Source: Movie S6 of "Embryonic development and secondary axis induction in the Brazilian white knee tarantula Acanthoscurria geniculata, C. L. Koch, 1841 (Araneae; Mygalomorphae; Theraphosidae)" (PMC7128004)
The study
The author describes the development of the Brazilian white knee tarantula, Acanthoscurria geniculata, from early cleavage to hatching, using time-lapse films of live embryos and fixed, stained embryos.

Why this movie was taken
It is an enlargement of the central part of one embryo (the left one) from a longer side-view film, to show individual cells at the surface. The caption gives 11600 min on the longer film's clock; it is unclear whether this is the first frame here. The embryo is untreated, with its chorion (whitish, granular material) left on, glued to a membrane under oil and filmed through a 45-degree mirror at about 25 °C. There is no fluorescent marker: contrast is the natural colour of cells and yolk. Some cells look whiter than others, and the author marked some of these in red; the red is added, not a reporter. The bright pinkish spot at upper left is not explained. Single panel; no clock or scale bar seen in the two frames checked; frame interval not stated.

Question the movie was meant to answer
How do cells of different appearance at the embryo surface behave over time?

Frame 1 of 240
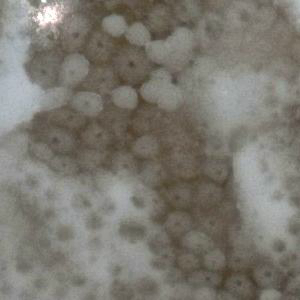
This is the living surface of a tarantula embryo about eight days into the longer film, which itself began partway through cleavage. In spiders studied so far, cleavage nuclei rise through the yolk with islands of cytoplasm, become surface cells, and later rearrange into a germ disc or germ band, while yolk feeds the embryo from within. With no reporter, cell identity must be judged from shape, behaviour and how cytoplasm and yolk scatter light.

Two cell appearances already coexist. Many broad, brownish cells lie nearly flush with the yolk, each with a dark central dot, probably the nucleus, in a paler halo with faint radiating texture. Among them sit whiter, sharply rounded cells, some alone and others touching in small clusters. Whiteness may mean denser, less yolky cytoplasm or a different depth. Some touching white cells are sisters: in the longer film, the upper pair forms by division of one large white cell within about an hour before this frame, and its right-hand neighbours come from another division about four hours before it.

The broad bright patches are part of the embryo rather than chorion. In the longer film they are absent at the start, arise among the white, cytoplasm-rich cleavage bodies and move beneath a stationary shell. No cell is yet marked in red. The movie can test whether the white cells keep their appearance, divide, move or sink inward; one frame cannot show any of these.

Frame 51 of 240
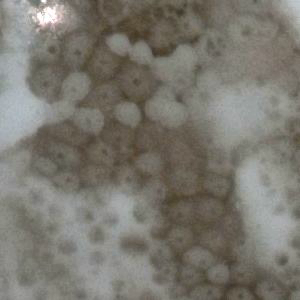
The embryo's surface slides about half a cell width while its white cells stay white and begin to change shape. The author marks about ten of them in red on a picture held still until now, so all real change here is one 20-minute step, too short to rule out whiteness as a rounded, mitotic state. White cells, brownish cells and bright patches shift together, while the shell's bright spot does not. The embryo or its surface layer is therefore moving inside a stationary shell; the whole egg is not rolling, and individual cells need not be migrating.

Within that shared shift, neighbours stay neighbours. The two linked white cells at the top of the group become tapered, the lone one below develops a blunt point, and the oval one becomes more compact. These changes probably reflect cortical tension, adhesion or early protrusive activity, though slight tilting could contribute. Farther down, an unmarked pale cell becomes rounder and whiter, so appearance may not be fixed in every cell.

No marked cell clearly divides or sinks out of view.

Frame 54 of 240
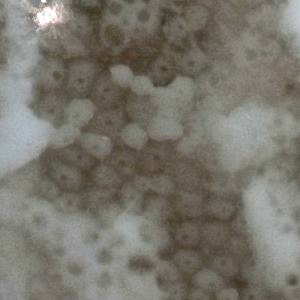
A surface cell appears to divide here, within about an hour. Below the lone white cell, a pale, rounded cell without a clear central dot lengthens, narrows at its middle and ends as two pale neighbours, which is what cytokinesis should look like. Temporary rounding and paleness can therefore accompany division, so not every pale cell need belong to the persistent white class.

The white cells instead stay white, still reshaping, and none clearly divides in this hour. The left-hand chain keeps its contacts while its lowest member flattens. To the right, the white group closes up, its dark gap disappearing. The brownish cell between the upper white pair and the lone cell loses its dark dot and looks smaller and greyer; it may be entering mitosis, with nuclear envelope breakdown, or be sinking or partly covered.

Cells and bright patches move together, away from the upper dome of the embryo, by nearly one cell width beneath a stationary shell, which supports movement of the embryo's surface as a layer over migration of single cells. Fresh nucleated cells enter view from above.

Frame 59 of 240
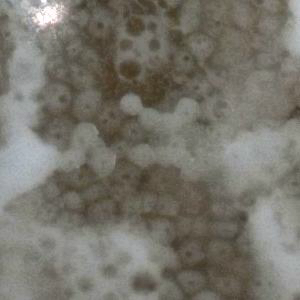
The white cells are gathering and spreading against one another, consistent with growing adhesion. In the left-hand chain, the lowest cell draws out a blunt point, rounds up, then broadens again to touch the upper member, turning the open chain into a cluster around a small dark gap. To the right, the lone cell and its neighbours merge into one pale field whose cell borders fade, probably because the cells flatten and overlap, though loss of focus could contribute. The upper-left white cell does the opposite, losing its taper and becoming a sharp sphere. None clearly divides.

The greyer brownish cell between them shows a dark dot again without an obvious daughter. This leaves completed mitosis unproven and weakens the idea that it was sinking away.

The surface does not move as one rigid piece: the uppermost cells advance about half as far again as those lowest in view, so distances along the direction of travel shrink. The surface layer is therefore probably also compacting as it slides under the shell.

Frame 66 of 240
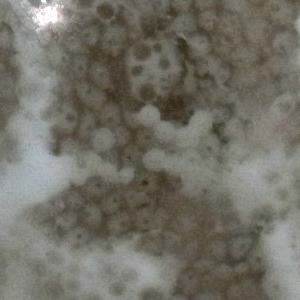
A white cell probably divides, and a second may be starting to. In the left-hand cluster, the upper cell is broad and single, then within 20 minutes becomes a smaller sphere joined by a thin neck to a lobe on the arm below, and the sphere then separates. Its radius falls by about a fifth, roughly halving the volume if it is spherical, and the lobe it leaves rounds up, which favours cytokinesis over simple detachment. The rightmost member, still a single blunt body most of the way, ends as two rounded parts joined by a constriction. This could be division or a protrusion.

Just above them, a paler surface cell loses its clear nuclear spot and splits into two neighbours over the same 20 to 40 minutes. White and ordinary cells may therefore both still be cycling, perhaps nearly together.

To the right, the white chain regains scalloped borders, so its apparent merging was partly loss of focus. The cells lowest in view now move farther than those around the white belt, so that part of the surface stretches, which argues against uniform compaction. The white belt may lag behind moving surface layers.

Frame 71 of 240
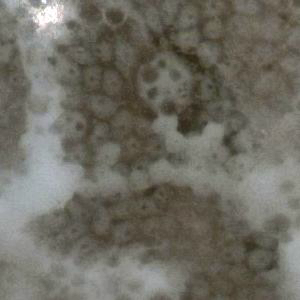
The white cells now link into one nearly continuous belt, so the separation I described was temporary. The cell that had rounded up on the left stays spherical at first, then broadens downward and rejoins the left-hand cluster. Its edge turns squarish and it looks duller, probably as it spreads and flattens. The constricted end of that cluster becomes two touching, rounded bodies, consistent with two daughter cells that stay adhered, and the outer one meets the right-hand group. The uppermost white cell loses its dome and becomes angular, pressed close to the dark-spotted pale patch above. That patch is probably a window into the embryo, with brown yolk bodies lying in pale cytoplasm.

The patch and the nearby surface cells advance slightly farther than the belt, closing the gap between them, which supports the belt lagging. Just below the belt, rounded brownish cells give way to bands running along it, as if squeezed in the direction of travel, although tilt or blur could contribute. Crowding plus adhesion could explain the joining; active migration toward each other is not shown. No white cell is seen to sink.

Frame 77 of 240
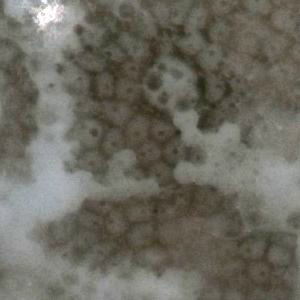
The white belt breaks apart, so its joining was another temporary contact. A narrow gap opens between its two halves about midway through the two-hour interval and widens, and each side ends in a smooth, blunt tip, as tissue does when adhesion gives way and cortical tension rounds the free edge. Nucleated brownish cells fill the gap and run on into those below, so they probably form a continuous layer, with the white cells lying over or between them. The left arm joins the large bright mass beside it without a visible border, so marked white cells may be fusing visually, or truly adhering, with older white material of the embryo.

The upper cell of the left-hand cluster rounds up again but stays attached, and the uppermost white cell lengthens into a short column. Neither divides.

The drift is now mostly sideways, with the spotted patch turning slightly and lagging. Below the belt, the bands are rounded, polygonal cells again, so the squeezing I proposed was temporary or a tilt effect.

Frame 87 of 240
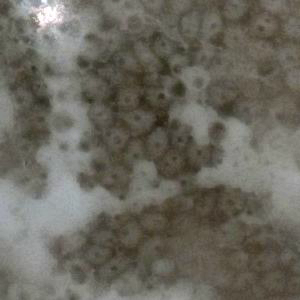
The ordinary surface cells travel as a coherent sheet. Those between the two white arms shift sideways by roughly a cell width in a little over three hours yet keep the same neighbours, and their dark central dots and radiating cytoplasm become clearer. The pale cell with the large dot at the left keeps a single dot, so it did not divide. This favours shared movement of the surface layer over individual migration.

The right-hand white material moves only about half as far as these cells, so it probably lies at another depth or is loosely attached to the sheet. A dark cell now sits in a notch between its upper strand and the short column, further opening the once continuous belt. The gap between the belt's two halves persists. Above, the spotted patch narrows to an oval with changing dark spots, then frays to a small ring and strand, probably as surface cells close over this opening onto yolk and pale cytoplasm.

The left-hand white hump stays attached and now shows a faint central dot, most likely its own nucleus, which supports reading it as a cell.

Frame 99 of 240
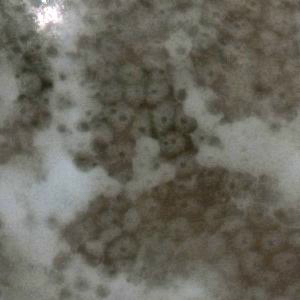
Ordinary surface cells are still going through nuclear division beside the white cells. The brownish cell just right of the white hump starts with a single dark dot, loses it for about an hour or more, then shows two dots side by side. This fits nuclear envelope breakdown followed by two daughter nuclei, and supports reading the dots as nuclei. The two dots stay together for more than an hour with no furrow, so the cell may be binucleate; in another spider, some extra-embryonic cells fail cytokinesis in this way (PMC4982120). Above it, a nucleated cell quickly pales, loses its dot and appears to become two pale bodies, which later darken and show dots. Paleness here is therefore temporary and linked to division.

The hump and the arm beside it now show several faint, separate dots, so this white strip is probably a small group of nucleated cells pressed together. It stays white as it moves with its neighbours, now back toward the upper dome. On the right, the lobe beside the notch disappears early and nucleated cells show there, while the upper strand lengthens toward its ring, probably as white cells or cytoplasm stretch or become covered. The gap in the belt persists.

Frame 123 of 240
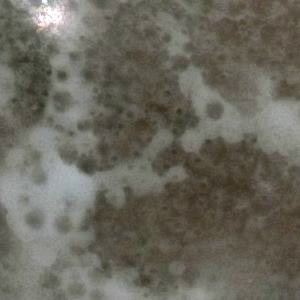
The ordinary surface cells are probably thinning over the yolk, dividing into smaller cells, or both. The large haloed cells with radiating cytoplasm, clear at the start, progressively give way over eight hours to finely mottled brown with small dark dots. In another spider, cells of the forming germ disc shrink and extrude yolk while the remaining cells flatten (PMC4982120); a similar change is possible here. The white margins stay fairly crisp, so defocus alone is a weak explanation, but I cannot trace individual cells through the change, and some dots could be yolk granules.

The white material reshapes much faster. The hump briefly touches the right-hand mass, so the gap I called persistent did close once, then reopened. The hump also parts from the left-hand mass, rejoins it, and ends as a long, branched band. Faint dots spaced about a cell apart run through the band, so it is probably many nucleated white cells in contact. A lobe of the right-hand mass rounds into a ball that almost detaches, then reconnects. A dark bump on that mass's upper margin ends up fully encircled, probably a yolk body enclosed by pale cytoplasm.

Such bulging, rounding and rejoining suggests deformable cells with reversible adhesion. No white cell clearly divides.

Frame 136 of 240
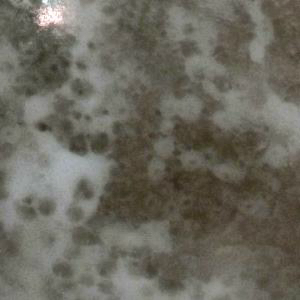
The deformable white band breaks up into separate, nucleated cells, which shows that it was made of adhesive, motile cells. The band first loosens from the left-hand mass, then narrows and splits over about four hours. By the end, small rounded bodies lie in a loose chain, and two patches have parted toward the right. Early on, several pale bodies of one cell's size each show a central dot, probably the nucleus. One of these separates, lengthens and appears to travel away from the band to join a pale patch below, while the left-hand mass shifts slightly the other way. Another leaves the band's lower tip and moves off over the brown surface on the opposite side. Shared drift does not explain such different directions. The left-hand mass keeps its bright, broad outline and encloses dark round bodies, so it is more likely pale cytoplasm or fine yolk with coarser yolk bodies in it.

The dotted, haloed surface cells briefly reappear clearly midway, then blur again. My suggestion of lasting thinning or subdivision is therefore weakened; changing focus, cell-cycle state or overlying material could explain the mottling. No division of a white cell is resolved.

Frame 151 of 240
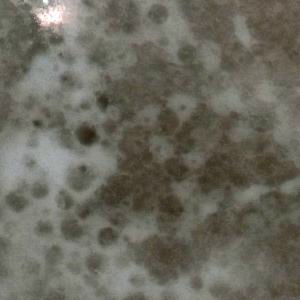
The pale cells released from the band spread out over the yolk-rich surface as separate, star-shaped cells, so they look like a loose, mesenchyme-like population. At best focus, about five lie scattered among the brown material, each with a dark central dot that is probably a nucleus, and several send short, tapering processes between the brown lumps. The one at the top can be followed most of the way; it stays nearly in place while its dot sharpens. None divides.

The brown areas around these cells look increasingly like clustered globules, probably yolk or yolk-rich cells under a thin cover.

The left-hand pale mass also changes internally. Of two dark bodies side by side at its upper margin, one fades, while the other rounds up and darkens into a sharp sphere. Within the mass, a dark irregular body swells into a paler disc. Independent changes like these fit yolk bodies or yolk-filled cells shifting within translucent cytoplasm. Changing depth could also alter their darkness. The cells and mass still drift slowly together.

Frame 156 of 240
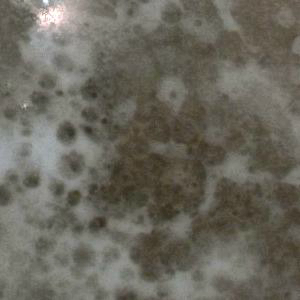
The pale nucleated cells over the yolk are spreading apart, at least one of them by its own movement. The top one, whose single dark spot can be followed throughout, moves only slightly more than the layer around it, first drawing out a downward tail and then rounding into a broader body above it. Its left-hand neighbour travels more than one and a half times as far in under two hours and its dot fades, widening their separation by about 40 per cent. The third cell stays nearly in place until its star shape becomes a flat strip and, in the last 20 minutes, its dot is lost, probably by spreading or slipping beneath yolk. None divides.

The brown yolk-rich mass is being reorganised around them. Its lumps join into a larger, smooth-edged lobe as pale strips open along its side and underside, probably cytoplasm or stretched cells between yolk lobes.

In the left-hand mass, the dark sphere briefly enlarges, then shrinks and pales, while smaller dark bodies gather beside it. This supports mobile, reshaping yolk bodies, though changing depth could alter their apparent size and darkness.

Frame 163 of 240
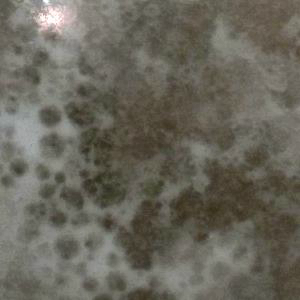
The brown yolk-rich mass is loosening where it borders the left-hand pale mass, probably as yolk bodies or yolk-filled cells separate and pale cytoplasm or thin cells intervene. The large central lobe first develops dark globules along its left and lower edges, then its underside breaks into rounded clusters, so the joining into one smooth lobe that I described was temporary. The lobe below narrows into a jagged column.

The third pale cell soon regains a star shape and a dark central dot, probably its nucleus, before blending into mottled material. Its earlier loss was therefore a temporary change of shape or cover. Its upper-left neighbour rounds up, then fades. The top cell stays traceable, becoming irregular and fainter. None visibly divides.

In the left-hand mass, the dark sphere persists, while the paler body below it rearranges its dark interior and then evens out, supporting mobile yolk contents. These bodies and the top cell shift in roughly the same direction, so most of this displacement is shared drift, while changing depth could contribute to the fading.

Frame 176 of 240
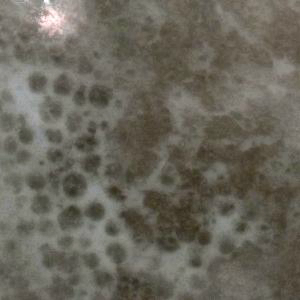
The yolk-rich material continues breaking up along the border with the left-hand pale mass, where its clumps are replaced by separate, rounded bodies. The dark column along this border loosens, then spaces out into spheres with mottled interiors, as the pale zone reaches farther between the brown lobes. One pale-rimmed oval body narrows at its middle, then rounds up again as a single sphere, so it probably deforms while freeing itself rather than dividing.

Rounding fits surface tension once contact with neighbours is lost, whether these are yolk-filled cells or yolk bodies; the absence of clear nuclei in the spheres leaves that open. Sharper focus or thinner cover could also reveal spheres that were already separate.

The older dark sphere and the paler body below it drift together by more than one diameter, so they probably share a moving layer. The lower one darkens, then pales, which favours changing depth over changing contents. To the right, pale seams branch between the yolk lobes, probably thin cytoplasm or stretched cells. The uppermost star-shaped cell keeps its dark dot and can be followed for the first half of the interval, travelling with the layer until it nears the edge of view. Another small star-shaped cell with a clear dot stands over the brown mass by the end, so this population persists while the yolk reorganises.

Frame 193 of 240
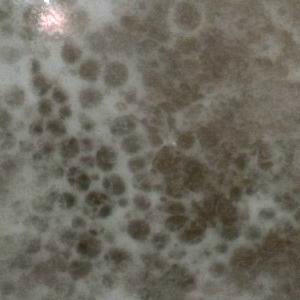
The brown yolk-rich mass keeps resolving into separate round bodies, and its left border retreats as pale material fills the spaces between them. From about midway, spheres appear along the flank and underside of the lower lobe, leaving it scalloped. This supports rounding-up after loss of contact, although a thinning cover could also reveal spheres already present. Without clear nuclei, yolk bodies and yolk-filled cells remain indistinguishable.

The spheres are deformable. The large mottled one in the left-hand pale area probably becomes bilobed, then oval, then compact and dark, then mottled again, without dividing. Its brief darkening may reflect depth as much as contents.

Much of the movement is shared: this sphere and the upper trio drift in the same general direction, and a pale-rimmed sphere entering from above joins the later sideways drift. However, the trio's member nearest the brown mass travels less, narrowing its spacing, so the layer probably also deforms. Small dark bodies gather in a chain at the far left, but whether a larger body fragmented is unresolved.

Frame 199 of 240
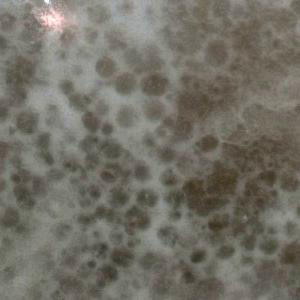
The yolk-rich material is still separating into round bodies, but the layer now also shears as it drifts. The upper trio keeps its arrangement, mainly moving sideways, so the narrowing I noted has not continued. The pale-rimmed sphere above it first moves sideways too, then turns sharply downward, keeping a fainter rim. It ends about a quarter closer to the trio in two hours, probably because it lies at a different depth or in a more mobile part of the layer. A rim that stays with a moving body is probably a thin shell of cytoplasm around yolk.

The lower lobe's downward extension breaks into a cluster and then spaced spheres, leaving a more compact lobe above. At the far left, the small dark chain loosens: its tapered top body rounds up, while several lower members blur as another sphere nearby sharpens, which suggests changes in depth as well as lost contact. The spheres still show no clear nuclei or divisions.

Over the brown mass to the right, thin pale lines now trace angular outlines, possibly edges of flattened cells, although folds in an overlying membrane could look similar.

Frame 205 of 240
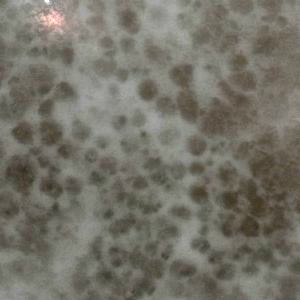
The brown yolk-rich mass keeps breaking up, and now its compact lower lobe gives way. The lobe drifts largely whole at first; late in the interval pale seams cut it into several globules, which end as a looser cluster of dark spheres. Seams before gaps suggest that units already bounded by membrane or cytoplasm lost contact, rather than one yolk body fragmenting. Clearer focus could help reveal them, and without nuclei, yolk-filled cells and yolk bodies remain indistinguishable.

The layer also stretches as it drifts. The upper trio moves about two sphere diameters, but its rightmost member lengthens into an oval while the sphere below pulls steadily away, widening their spacing by roughly half. Local tension could do both, though overlapping spheres might mimic elongation. Above, the same pale-rimmed sphere moves on along the edge of the brown mass and flattens as pale space opens beside it. Its rim stays with it, which supports a lasting coat around one body.

The angular lines I read as possible cell edges have mostly faded, so that reading gains no support. No division is resolved.

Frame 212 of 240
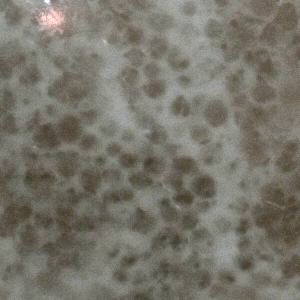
The yolk-rich bodies are regrouping as well as separating, so contacts between them are probably reversible. The lower brown lobe is a compact mass again by the end, with only thin seams showing, so the breakup I described last was at least partly temporary or a focus effect. Beside it, several dark spheres pack into a tight cluster late in the interval, when a large one sharpens quickly. That could be contact tightening, or a sphere rising from below. A pale channel now separates this cluster from the smaller bodies bordering the brown mass.

The layer keeps drifting but not evenly. The upper trio moves nearly two sphere diameters, while the dark pair at the far left moves less and draws into contact. Spheres from above follow the trio into the pale zone. The trio's oval member probably rounds up, so its stretch looks elastic or due to overlap. The left member becomes two-lobed, but without nuclei this could be deformation, overlap or the start of separation; division is not shown.

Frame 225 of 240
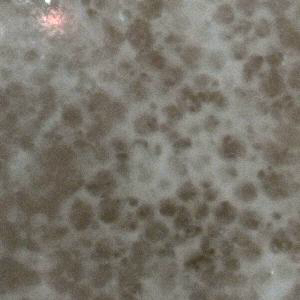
The yolk-rich bodies keep exchanging contacts while their layer shears. The tight cluster I described spreads sideways and blurs midway into one dark mass, then resolves into separate spheres lining a wider pale zone. Its packing was therefore temporary, and part of the apparent merging was probably overlap or changing depth. Just below it, a ring of small globules closes into one irregular clump, so loosening and clumping happen together. Higher up, another small ring probably opens into a chain.

The motion is not one rigid drift: early on, the cluster's large sphere moves about twice as far as the large sphere of the trio, and in a different direction. That trio member stays single but loses its smooth outline; its two-lobed neighbour cannot be followed to a clear separation.

On the left, one of the paired dark spheres fades into a broad brown area, perhaps rejoining it or becoming covered. On the opposite side, the brown mass continues breaking into lobes. Nuclei and division remain unresolved.

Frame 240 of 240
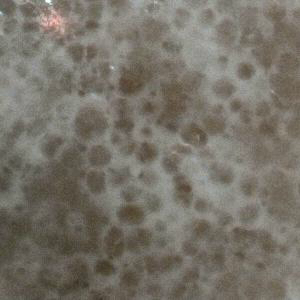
The yolk-rich bodies end the movie still separating and reshaping, with pale material now reaching between them over much of the surface. The large dark sphere bordering the lower brown mass can be followed most of the way. It stays round at first, tapers late, then becomes a smaller, flattened oval without splitting, probably by deforming against its surroundings or sinking partly out of view. Higher up, another large sphere moves downward with a smaller partner, which then fades while the large one persists.

Nucleated cells do come into view beside them. In the last third of this five-hour interval, two or more pale, rounded to star-shaped bodies, some with a dark central dot, appear over the smooth brown area next to the tapered sphere, and resemble the earlier star-shaped cells. Because nuclei show there and never in the dark spheres, the spheres are more likely yolk bodies than cells, though dense yolk could hide a nucleus.

Fine curved lines appear late around the upper sphere and could be folds in an overlying membrane or stretched cell edges. The packed spheres below the pale zone loosen into mottled clumps, so contacts remain changeable. No division is resolved. Individual marked cells cannot be followed to this point, so their fate stays unknown.

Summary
The embryo's surface consists of nucleated cells over yolk, seen through a stationary shell. Frames 1–50 are one still picture. Matching to the longer film then gives 20 minutes per frame: frame 51 is 11600 min, about day eight, and frame 240 is about 63 hours later. The bright patches that move with the embryo are embryonic material, probably pale cytoplasm or fine yolk, not chorion. Broad brownish cells with dark central dots, probably nuclei, lie beside rounder, whiter cells. The surface first slides away from the upper dome of the embryo, then back toward it (87–176), and later sideways and down, never quite as a rigid sheet. White cells join into a nearly continuous belt by 71, part by 77, and touch again around 107–109. The left half becomes a branched band with many faint nuclei, which breaks into single nucleated cells at 123–136. By about 146 these are scattered, star-shaped cells over the yolk. From about 151 to 240, dark round bodies separate, cluster and deform in pale material; they never show nuclei, although nearby cells do, so most are probably yolk bodies. In the longer film a bump, probably the primary thickening and then the cumulus, rises on the dome, travels aside and flattens at about frames 132–182, so these later changes probably accompany gastrulation.

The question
The movie answers this partly. Ordinary brownish cells keep their neighbours while drifting (77–87). Several divide, paling briefly as they do (51–54, 60–62), and one shows one dot, none, then two without a furrow (87–99). White cells stay white far longer, round up, taper, flatten, and make and break contacts. They also divide: the longer film shows two clear white-cell divisions in the five hours before frame 1, and one marked cell probably divides at 60–62, another perhaps at 65–67. So whiteness is neither just mitosis nor a sign of having left the cell cycle. The left-hand marked group can be followed as a group, though not cell by cell, into the band and the star-shaped cells. Whether white cells sink inward is not shown, and their final fate is unresolved.

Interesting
First, a cohesive white group seems to become scattered, star-shaped cells within about 13 hours (107–146). This looks like weakening adhesion in a motile population; whether they become yolk-associated cells or blood cell precursors is only a guess. I am fairly sure of the scattering, less sure that all these cells were marked. Labelling single cells, staining membranes and cadherin, and tracking them would test this.

Second, white and ordinary cells divide within the same 20 to 40 minutes at 60–62. Division may be partly synchronous, but so few cells were followed that confidence is low. Phospho-histone H3 staining and a live nuclear marker would show it.

Third, yolk bodies become visible as haloed surface cells disappear (99–240). In another spider, germ-disc cells shrink and extrude yolk while the other cells become large and flat (PMC4982120). The same may happen here, or focus and tissue depth may change. Confidence is low to moderate. Sectioning at matched times with DNA, membrane and yolk stains would distinguish these.

